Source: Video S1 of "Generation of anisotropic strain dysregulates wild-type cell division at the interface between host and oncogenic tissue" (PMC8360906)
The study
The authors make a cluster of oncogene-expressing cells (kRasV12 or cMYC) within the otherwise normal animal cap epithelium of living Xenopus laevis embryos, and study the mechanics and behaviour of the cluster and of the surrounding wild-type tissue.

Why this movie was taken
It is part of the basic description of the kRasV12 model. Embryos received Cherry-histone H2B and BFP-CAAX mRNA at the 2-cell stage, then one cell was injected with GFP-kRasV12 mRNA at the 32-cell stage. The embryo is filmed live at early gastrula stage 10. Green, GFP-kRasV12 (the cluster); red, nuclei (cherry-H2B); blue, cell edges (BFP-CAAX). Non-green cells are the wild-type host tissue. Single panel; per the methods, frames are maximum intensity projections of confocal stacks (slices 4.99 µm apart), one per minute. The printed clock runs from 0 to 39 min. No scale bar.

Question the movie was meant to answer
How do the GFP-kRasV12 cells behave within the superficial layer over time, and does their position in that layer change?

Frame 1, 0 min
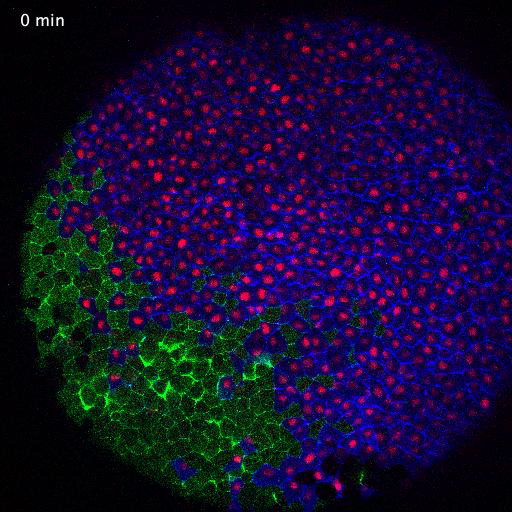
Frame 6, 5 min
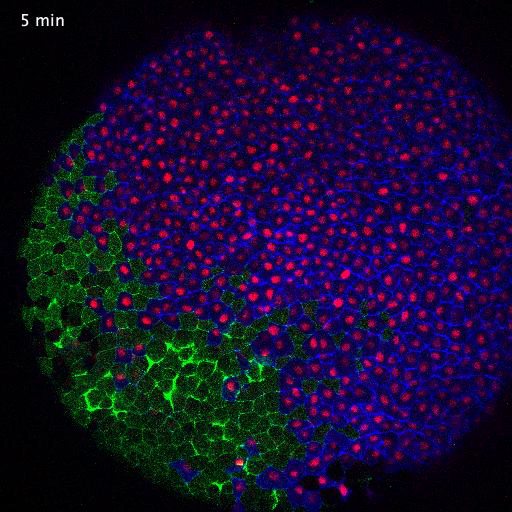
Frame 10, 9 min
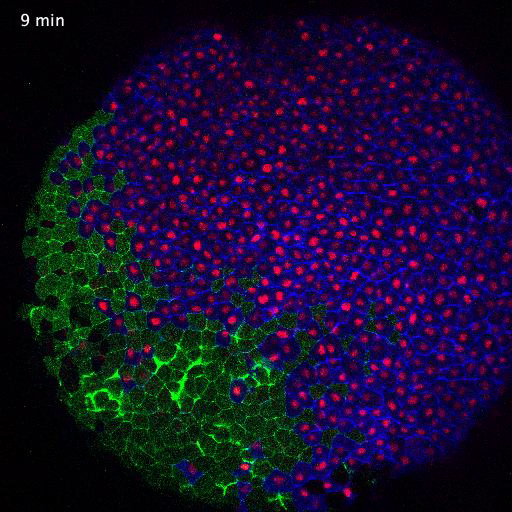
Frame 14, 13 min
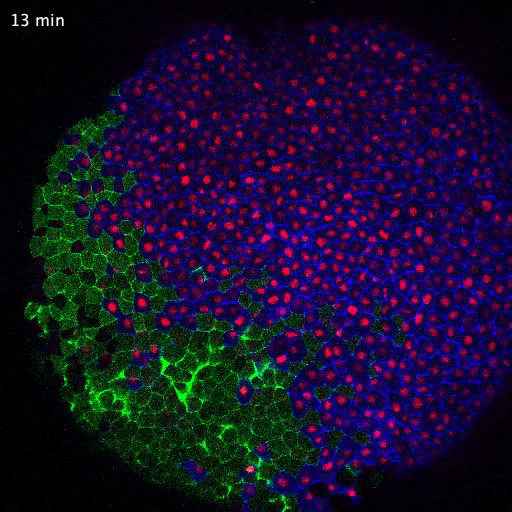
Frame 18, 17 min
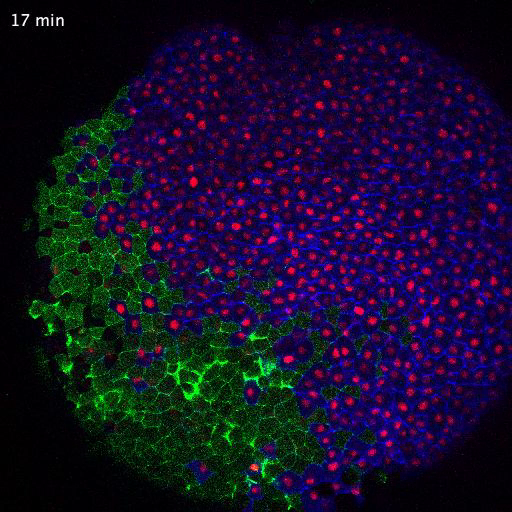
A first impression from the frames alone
KRasV12 membrane gathers into stars, rings and bars, then disperses, without lasting closure of most of the cells beside it. Frames: strong GFP-kRasV12 sites form and loosen over a few minutes. The central V is thick at frames 10-16 and opens at 18-22. The ring near the edge brightens by frame 10 and then fades. The deeper chain assembles at 24-32 and breaks into thick junctions by 38. Many low-signal kRasV12 borders stay quiet. Established: active Ras can drive membrane ruffling and actomyosin contraction. Inference: the patch is excitable, with local, reversible border activity in a minority of cells. Membrane may be folding or ruffling at junctions, or tension may pulse without a ratchet that would make constriction permanent. Uneven expression alone would label the same cells throughout and would not produce this turnover.

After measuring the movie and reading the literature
Bright cell borders shift inside oncogene patch
In one frog embryo, a few borders inside a patch of oncogenic-Ras cells swell into bright stars, arcs and bars for minutes to tens of minutes and then fade or move; none of the five neighbouring cells measured closed, although two narrowed somewhat, and the movie cannot tell membrane activity from a change in depth.

Start with what could not be tested. There are no optical sections, no membrane-GFP control patch, no live actin or myosin, and no second kRasV12 movie. What makes these borders bright is therefore untested, and everything below concerns one embryo.

What is seen is a real change of pattern. Most borders in the patch stay thin, while 1.1-2.0% of its area, in 21-36 sites per frame, becomes very bright. Overlap between bright patterns falls from 0.70-0.81 after one minute to 0.22-0.26 after sixteen, against at most 0.10 for displaced patterns. So the pattern turns over, but part of it persists.

The first reader's timing is only partly right. All three named structures exist. Small sites last a median of 5 minutes, but the central complex can be linked through the whole movie: its V loses its base and its arm becomes a star. The ring is present from the first frame, and its arc later changes side. The deep chain grows from an arm already visible at frame 17.

The claim of no lasting closure holds narrowly. Two watershed attempts failed and were dropped. A radial measurement that detects digitally shrunken cells shows 0 of 5 cells closing. Three kept their size or grew. Two, both at the star, narrowed by 13-17%, and one of these dipped sharply and recovered, perhaps by detection error. This weakens 'the cells do not change'. Cells lost inside the star would have been missed.

An artefact should be flagged: the whole green channel varies by about 4% every 8 minutes. It cannot make the sites, but would look like synchronous pulsing.

The leading reading, about 45%, is contractile or remodelling junctions. The paper's fixed clusters show phospho-myosin II and actin at vertices between rounded cells, and ablation shows about threefold faster recoil than in GFP clusters. In related frog tissue, active Mrtf gives actin flashes and rounded cells. Against it, the movie is a projection of 5 micrometre slices, sections show extra layers and detaching cells, and another embryo's still has a filled star and bars between host cells. Deep cells or clefts could give the same shapes. Slow basal loss, which the paper reports, is also possible at the star. Nothing here demonstrates excitability.

The paper shows stills of this movie (Figure S1E) without describing these borders. What is left as new is a time course in one embryo, a modest lead that needs z-stacks, live myosin and a GFP-CAAX patch.

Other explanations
1) Depth and projection (about 30%): deep or detaching GFP-kRasV12 cells, or clefts, seen between surface cells in a maximum projection of 5 um slices. For: extra layers and detached cells in sections (Fig S1F,G), haze, filled wedges, Fig 1C. Against: nearby borders stay sharp and quiet. Not excluded.
2) Slow apical narrowing or basal loss (about 15%, raised after): for, both star cells measured narrowed 13-17%, and the paper quantifies basal loss in clusters (Fig 1G,H). Against: 0 of 5 closed; the paper finds no significant area difference in clusters (Fig S2G,H legend). Cells that vanished inside the star would have been missed.
3) Ras-driven ruffling or macropinocytosis (about 5%): known in cultured cells from abstracts only; no cups resolved.
4) Other, including residual imaging effects (about 5%). Global intensity change is rejected as the main cause: about 4% against sites above 3.5x median. A change of focus over a small area is not excluded and belongs with rival 1.
5) Unequal expression as sole cause: disfavoured, since bright arcs change side on the same cell.

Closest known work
Nearest opened outside the source: PMC12448316 (passages). Same: Xenopus ectoderm, activated contractility gene, rounded cells, F-actin flashes, junction remodelling. Differs: Mrtf rather than kRas, actin imaged directly, apical constriction in 46% of cells.
PMC8360906 (source, opened): static vertex foci and raised tension in the same clusters. What is left as new is only the time course of GFP-kRasV12 at borders in one embryo.
Not opened, abstracts only: PMC7403717 (pulsed constriction and ratcheting in Drosophila), PMC4453128 and PMC8191585 (Ras, ruffling, macropinocytosis). Xenopus Rho flares are a recalled lead; checks did not return that work.

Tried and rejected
Two watershed area measurements, both unreliable. Their border-area correlations (r -0.38, 0.68, 0.87, 0.95, -0.37) are driven by failed segmentations; even so, they do not support a simple 'brighter means smaller' rule. Global pulsing: attributed to acquisition. BFP as independent membrane marker: rejected for chroma crosstalk, since red and blue both rise at bright green. cMYC movie as control: its bright-blue fraction rises as the median bleaches. First ring crop was off target and redone. Host-tissue bar ambiguous, next to weakly green cells.

